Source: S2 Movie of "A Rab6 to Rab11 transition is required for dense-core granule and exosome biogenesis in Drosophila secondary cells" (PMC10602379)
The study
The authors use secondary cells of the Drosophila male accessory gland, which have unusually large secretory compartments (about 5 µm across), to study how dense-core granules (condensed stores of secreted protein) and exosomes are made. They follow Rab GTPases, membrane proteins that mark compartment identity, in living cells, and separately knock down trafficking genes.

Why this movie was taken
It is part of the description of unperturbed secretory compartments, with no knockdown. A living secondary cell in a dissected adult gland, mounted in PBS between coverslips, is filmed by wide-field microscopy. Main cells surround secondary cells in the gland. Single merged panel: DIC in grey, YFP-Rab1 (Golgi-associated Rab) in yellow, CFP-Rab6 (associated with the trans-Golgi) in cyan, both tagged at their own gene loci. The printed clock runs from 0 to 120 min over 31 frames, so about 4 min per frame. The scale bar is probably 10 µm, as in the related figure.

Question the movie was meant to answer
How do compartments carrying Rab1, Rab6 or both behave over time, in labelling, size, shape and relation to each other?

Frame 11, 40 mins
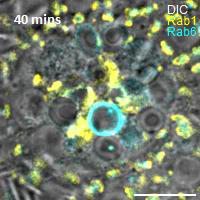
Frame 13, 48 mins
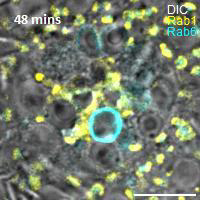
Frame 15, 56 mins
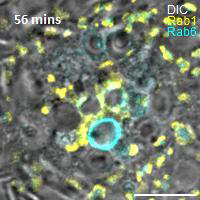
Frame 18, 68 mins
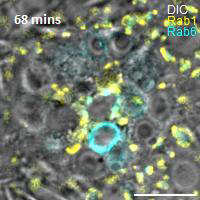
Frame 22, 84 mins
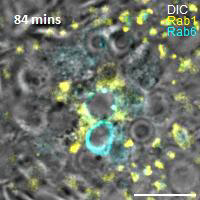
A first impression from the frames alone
Two mixed-Rab precursors appear to fuse with each other while the adjacent Rab6-only compartment stays separate. Seen: at 56 min a continuous Rab1-rich wall separates two lumens. At 60 min the wall is gone and one elongated lumen remains, which shortens and broadens by 64 min and never divides again. The Rab6-only central compartment touches the pair but does not join. Inference: this is homotypic fusion between precursors of matching identity, so micrometre-scale compartments may grow by merging at the mixed-Rab stage and lose the ability to merge with compartments at another stage. Alternative: the wall was a Golgi sheet between two lobes of one compartment, or it tilted out of focus.

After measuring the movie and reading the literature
Two young secretory compartments merge into one
In one living fly gland cell, two small secretory compartments carrying both Rab1 and Rab6 appear to merge within four minutes while a touching Rab6-only compartment stays separate, which is the event the source paper published this movie to show.

Three decisive tests of fusion cannot be run on this movie: mixing of contents, a view at other depths, and sampling faster than every 4 min. What follows rests on one pair of compartments in one cell.

Secondary cells of the fly accessory gland build secretory compartments several micrometres wide. The first reader saw two small compartments carrying Rab1 and Rab6 become one between 56 and 60 min, while a touching Rab6-only compartment stayed apart.

The change is real in the pixels. A labelled wall lies between two lumens through 56 min (peak 79-105), falls to 14 at 60 min, close to the lumen background, and is not seen again to frame 24. The barrier to the Rab6-only neighbour persists to the last frame, though it drops from about 100 to 54 as the movie bleaches. Nothing jumps in position, focus or brightness. The new lumen is long and notched, then rounds up, its long axis falling from about 5.7 to 4.2 µm (rescaled).

Fusion is the best explanation. Separate Rab6 outlines before the event, seen in the published single-channel images, argue against two lobes of one compartment. A rough conservation check came out mixed: surface is about kept (0.95-1.19 times) but volume rises 1.3-1.9 times. Entry of fluid or cargo, or a change of section, could explain that; simple addition of two spheres would not.

The wider idea, that compartments lose the ability to merge with those at another stage, is untested. One neighbour failed to merge, and contact without docking would look the same. In S1 one pair of touching Rab6-only compartments stayed separate in 6 of 6 frames measured, and no clear second merger appears in that movie.

This event is the published purpose of the movie. Its title is 'Fusion of Rab1/Rab6 co-labelled compartments', and S3 Fig marks the same two compartments and their product. The Results add that Rab6-only compartments do not appear capable of homotypic fusion, and the Fig 9 model includes the step. The authors told reviewers that such events are sporadic and explain only part of growth. Figs 1 and 2 and S1 and S2 Figs show no fusion. Homotypic fusion of immature granules is also known in mouse beta cells and fly salivary glands.

What is left is narrow: an explicit statement that a mixed compartment did not merge with a Rab6-only one, from a single contact that the authors' own figure displays. I score the finding low.

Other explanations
1. Wall tilted or moved out of the plane, about 5%. For: single plane; the section area jumps at frame 16. Against: no focus or drift jump, lasting loss and rounding.
2. Two lobes of one compartment already joined at another depth, about 7%. For: Rab1-rich wall continuous with Golgi label, gaps in the left outline. Against: separate Rab6 outlines at 52 min and well-separated lumens at 40 min. Z-stacks were taken except for the Rab6-to-Rab11 movies, so the authors probably had depth data, which is not released as a movie here.
Neighbour not merging: it may lack docking, be separated by Golgi material or lack time, rather than have lost competence. One contact cannot tell.

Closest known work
Nearest: PMC10602379 (source, opened): same movie, event and interpretation. Left as new: only the explicit mixed-versus-Rab6-only contact, n = 1.
PMC5094852 (opened in part): HID-1 needed for homotypic fusion of immature granules in mouse beta cells; no Rab1/Rab6 stage in the passages read.
PMC11588341 (opened in part): exocyst needed for homotypic fusion of immature glue granules in fly salivary gland; different gland.
PMC9813115 (abstract only): glue granules grow by homotypic fusion, Rab26 on immature ones.
PMC6492190 (opened in part): Rab map of secondary cells; no homotypic fusion in passages returned.
PMC12361456 (opened in part): DCG compartments fusing with lysosomes, a different event.

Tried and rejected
Drift, focus jump and repeated frames as causes. Watershed areas leaked and were discarded. First ray-traced areas used a wrong scale (52 px); redone at 62 px with 8 contour settings. Neighbour contours failed in several frames and are unused. Channel unmixing was too noisy to measure each Rab alone. The sphere-based conservation check came out mixed: surface roughly kept, volume not. No repeat in S1.

